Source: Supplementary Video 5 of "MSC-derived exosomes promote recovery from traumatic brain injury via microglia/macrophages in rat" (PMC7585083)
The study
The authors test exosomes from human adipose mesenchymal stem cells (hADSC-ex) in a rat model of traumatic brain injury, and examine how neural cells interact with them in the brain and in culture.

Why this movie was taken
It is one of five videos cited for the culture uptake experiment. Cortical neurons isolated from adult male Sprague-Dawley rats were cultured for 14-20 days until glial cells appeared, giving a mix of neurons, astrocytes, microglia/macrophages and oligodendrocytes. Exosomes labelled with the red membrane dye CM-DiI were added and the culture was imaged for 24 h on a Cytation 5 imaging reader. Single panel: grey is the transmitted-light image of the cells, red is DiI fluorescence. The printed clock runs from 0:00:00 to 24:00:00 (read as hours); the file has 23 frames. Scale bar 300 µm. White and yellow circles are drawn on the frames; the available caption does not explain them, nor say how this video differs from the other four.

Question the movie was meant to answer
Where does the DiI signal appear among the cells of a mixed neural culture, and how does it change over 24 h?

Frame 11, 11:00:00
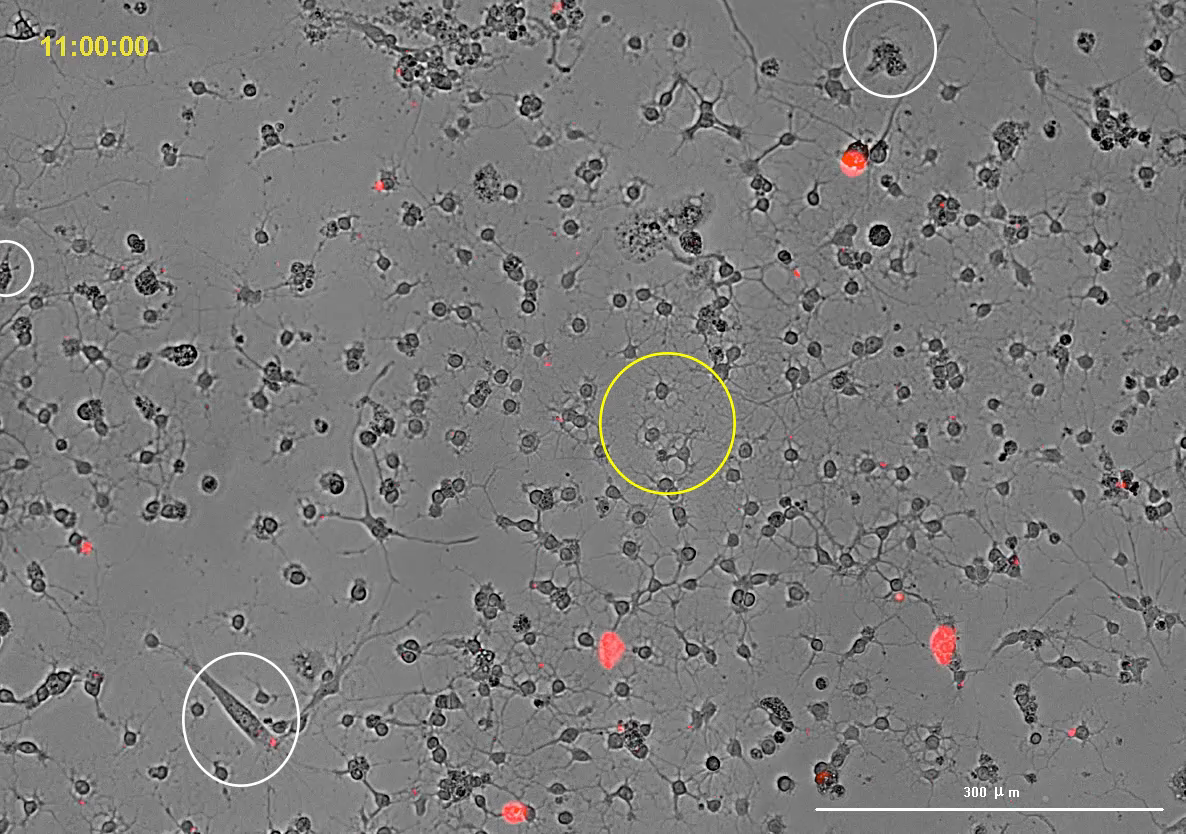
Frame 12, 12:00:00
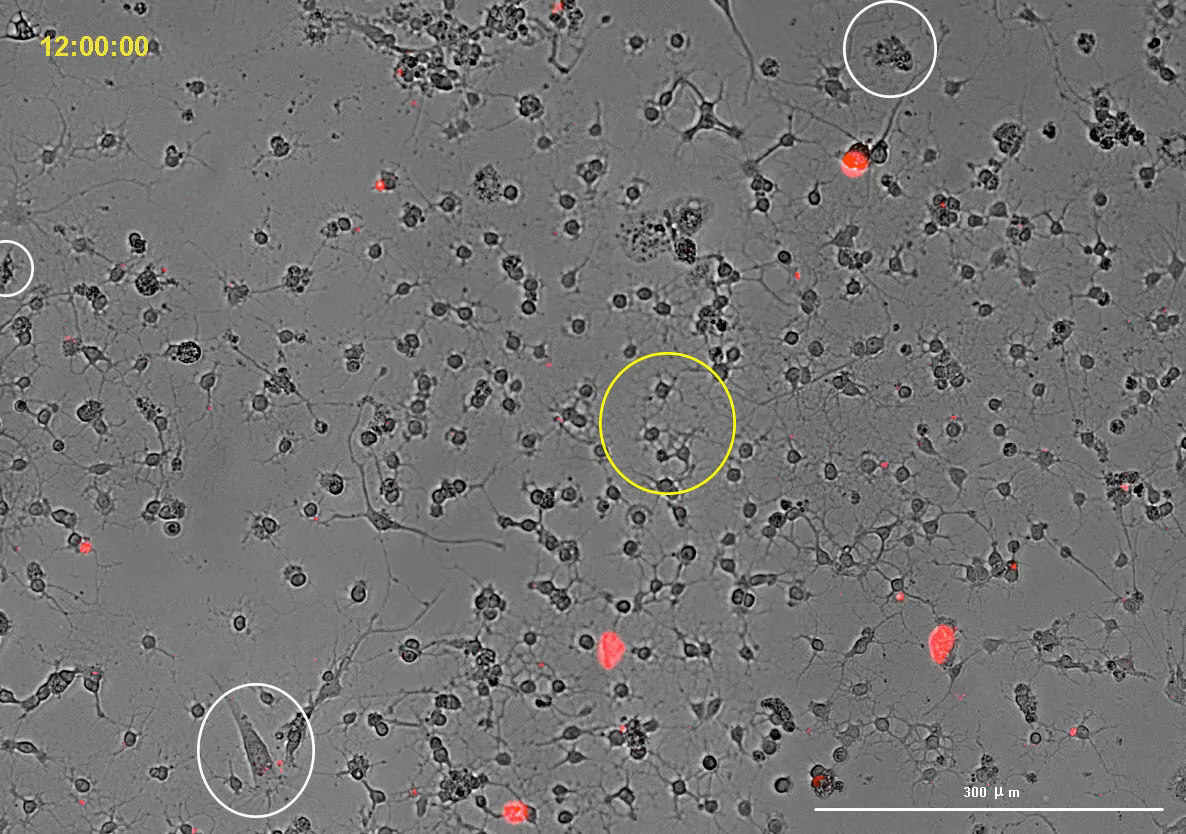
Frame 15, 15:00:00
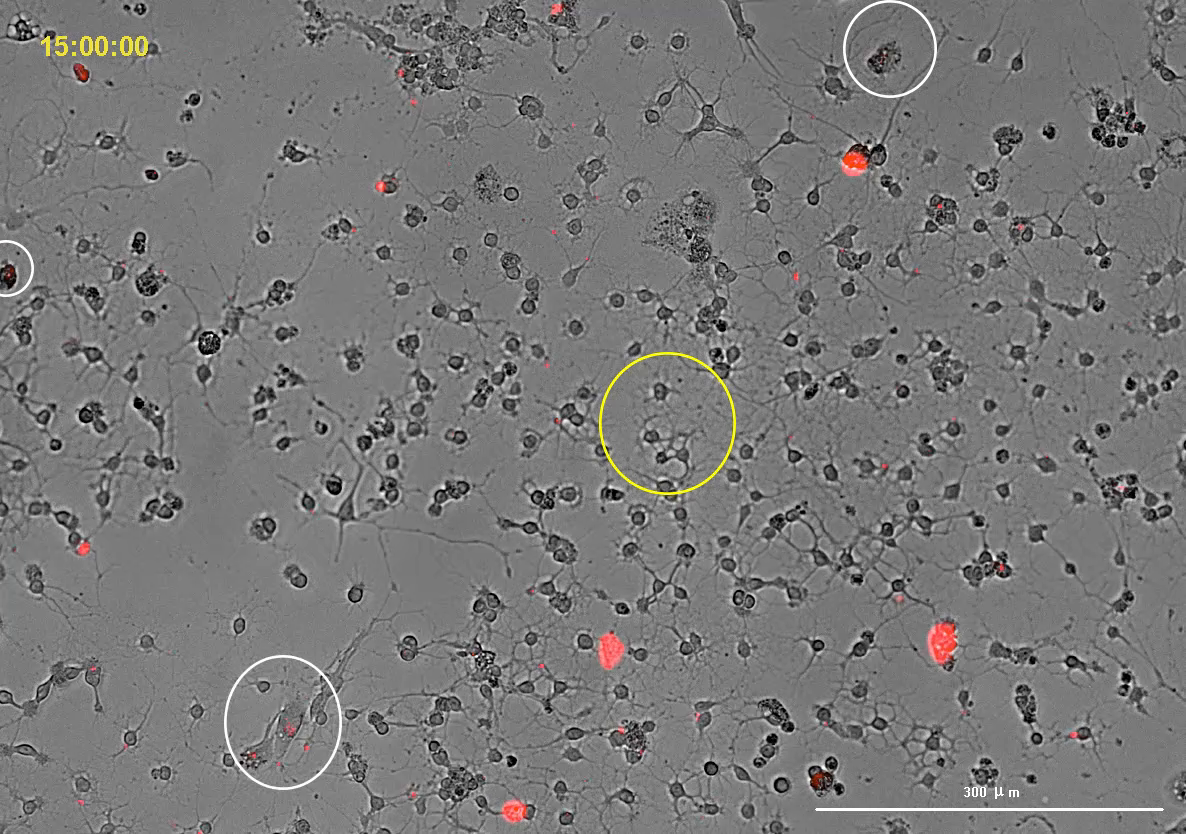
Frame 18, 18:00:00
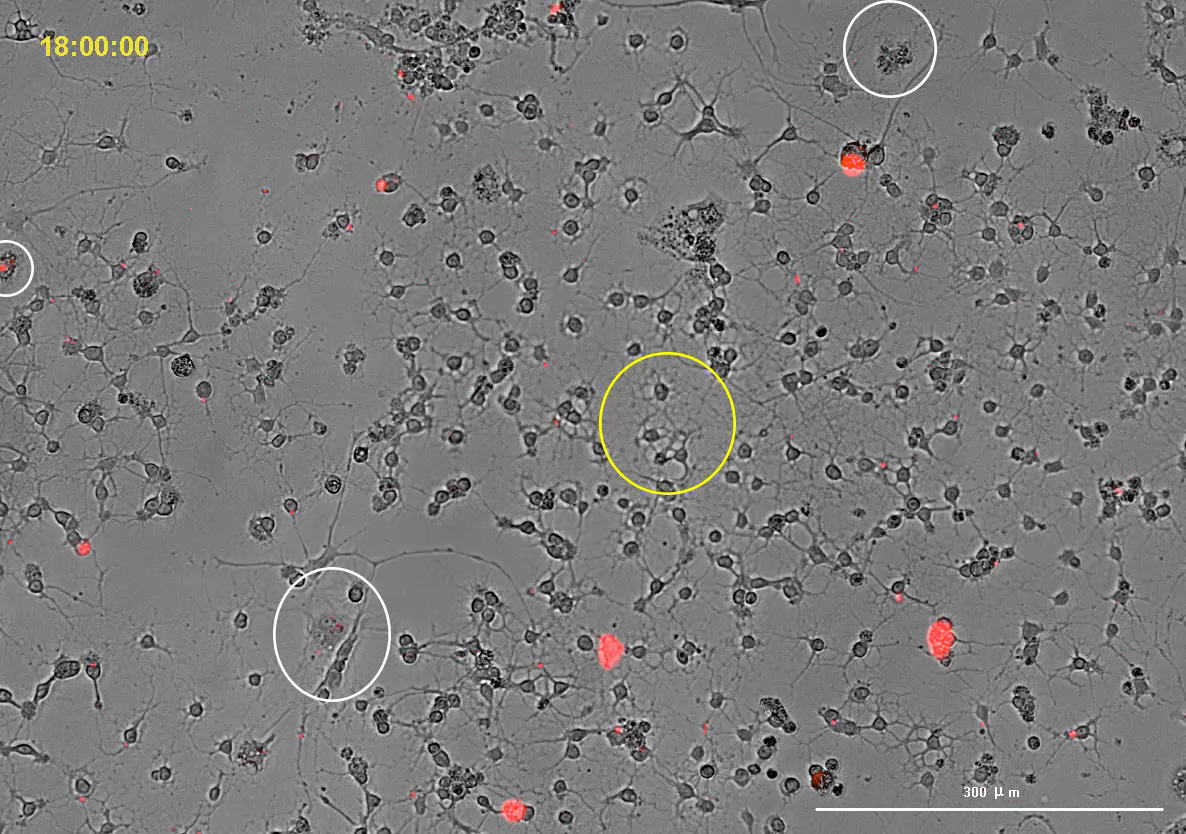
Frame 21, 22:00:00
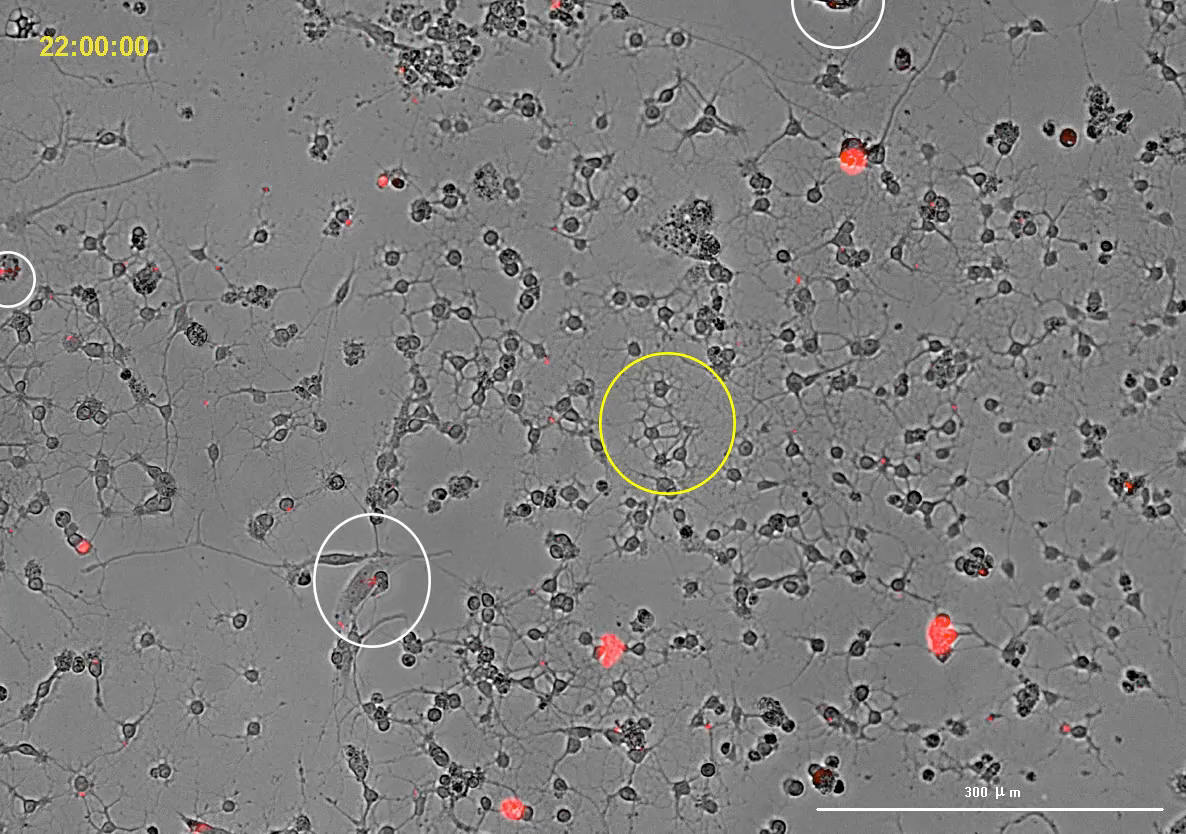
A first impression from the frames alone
An unlabelled cell repeatedly reverses polarity, and its soma follows the new process only after hours. The frames show a rightward process growing at clocks 11-14 while the soma then moves the other way. A leftward process appears by clock 18, lengthens about 115 µm and branches while the soma is nearly still (clocks 20-22), and the soma then follows it by clock 24. Some migrating neural cells are known to extend a leading process before moving the soma. The inference is saltatory migration of a progenitor or glial cell in an adult-derived culture, which the background does not mention.

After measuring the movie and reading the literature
A wandering brain-culture cell keeps growing new arms
One dye-free cell in a rat brain culture kept growing long arms in new directions and moving its body, but its body followed the newest arm no more reliably than chance could give, so this looks like ordinary crawling of a neural or glial cell.

The boldest claim, that the soma follows each new process after hours, does not hold as a rule. Of four main processes in this one cell, the soma clearly followed two, partly followed one and ignored one. Only 4 of 9 large soma steps ran within 45 degrees of the growing process (p = 0.095 against random directions), and 3 of 9 near the longest (p = 0.24). Movement along any process was no better than chance (p = 0.46). Nine steps give little power.

The cell itself is real and unusually mobile. It can be followed from the first frame. The image is stable to about a micrometre after frame 2, and all eight neighbours measured move less: 1.1-4.5 µm per step on average against 14.7 µm. Its body shows no DiI signal, although the same measure detects dye in the cell beside it.

At clocks 6-8 an upward process lengthens from 79 to 126 µm and the body moves 66 µm up by clock 14. This is the one clean extend-then-follow event, and the first reader did not mention it. A right-hand process then grows from 68 to 187 µm, but the body shifts 43 µm, mainly left, at clocks 12-16. A left-hand process, present by clocks 15-16, gains 113 µm between clocks 18 and 22 and branches while the body is nearly still. These observations support the first reader.

The ending does not fully. Between clocks 22 and 24 the body goes about 29 µm left but 46 µm down, 55 degrees off the left process, and finishes along a new downward one. The jump coincides with loss of the right process beside a DiI-positive cell. Tension release is possible but untested, from one event.

Comparable wandering appears in one cell in each of two of the four other movies: out and back in Video 3, and along a new process in Video 4, by eye. The Video 3 return ran 77 degrees off the longest process, against a simple rule. No movie lacks exosomes.

Exploratory multipolar movement of a glial progenitor, other glial cell or immature neuron is the best reading. Identity and mechanism are inference. Figure 4, Supplementary Figure 2 and the passages read treat this culture only as evidence of dye uptake. The nearest paper opened, on cultured Schwann cells, already shows direction change through process remodelling; progenitor bursts, interneuron reversals and tension coupling are also known. What remains is an unidentified example in a mixed CNS culture, so interest is low.

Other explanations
1. Tension release, or displacement by the neighbouring DiI-positive cell, contributing to the clock 22-24 move (about 35%; 1 event). For: contact at clocks 20-22, and the right process and junction are gone at clock 23 when the soma jumps about 29-35 µm. Against: 7 of the 9 large steps occur before this, and no force or cut was measured.

2. Immature migrating neuron rather than glia (about 20%). For: long thin branched processes and saltatory moves. Against: multipolar form; no marker.

3. Schwann-like, astrocytic or other non-progenitor glia (about 25%). For: cultured Schwann cells switch form and turn. Against: CNS culture; no marker.

4. Two cells confused (under 3%). Against: soma and at least one process carry over in every interval viewed.

5. Drift or splice (under 1%). Against: checks.

6. Exosome effect (under 5%). Against: no DiI in the soma. Not excluded, as there is no exosome-free movie.

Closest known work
Nearest: PMC3522601 (opened). Cultured Schwann cells switch between unipolar, bipolar and multipolar forms and change direction by doing so; multipolar cells move their tips while the soma moves slowly. Same: direction change through process remodelling. Differs: isolated, identified peripheral glia and faster change (within half an hour). Left as new: only an unidentified cell in a mixed CNS culture.

PMC3648797 (opened): oligodendrocyte progenitors move in a saltatory way; it cites a mean of 10 µm/h and a maximum of 120-140 µm/h, so the bursts here are in range. Differs: no long-process reversal in the passages read.

PMC11412908 (opened): control embryonic interneurons show frequent, very short polarity reversals on dissociated cortical cells; active PAK3 makes them long. Differs: identified embryonic neurons.

PMC7490296 and PMC11790904 (opened): leading process extension then soma translocation; the second links them by membrane tension. Differs: leading-process neurons, not a multipolar cell.

PMC7642122 (interneuron process branching and nucleokinesis): abstract only.

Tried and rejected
Drift, splice and cell swap: rejected. Faint label in the soma: none, while the DiI-positive neighbour is detected. 'Growing process predicts soma direction': 4 of 9 large steps, p = 0.095, and 3 of 8 large steps once the upward cycle's own step is left out. 'Longest process predicts direction': 3 of 9, p = 0.24. 'Soma moves along some process': 7 of 9 within 45°, but no better than chance because the cell has 3-5 processes (p = 0.46). Fixed lag: one clear event only. Traced length of the right process at clocks 16-20 (231-290 µm) is not relied on because the path passes a branched junction.

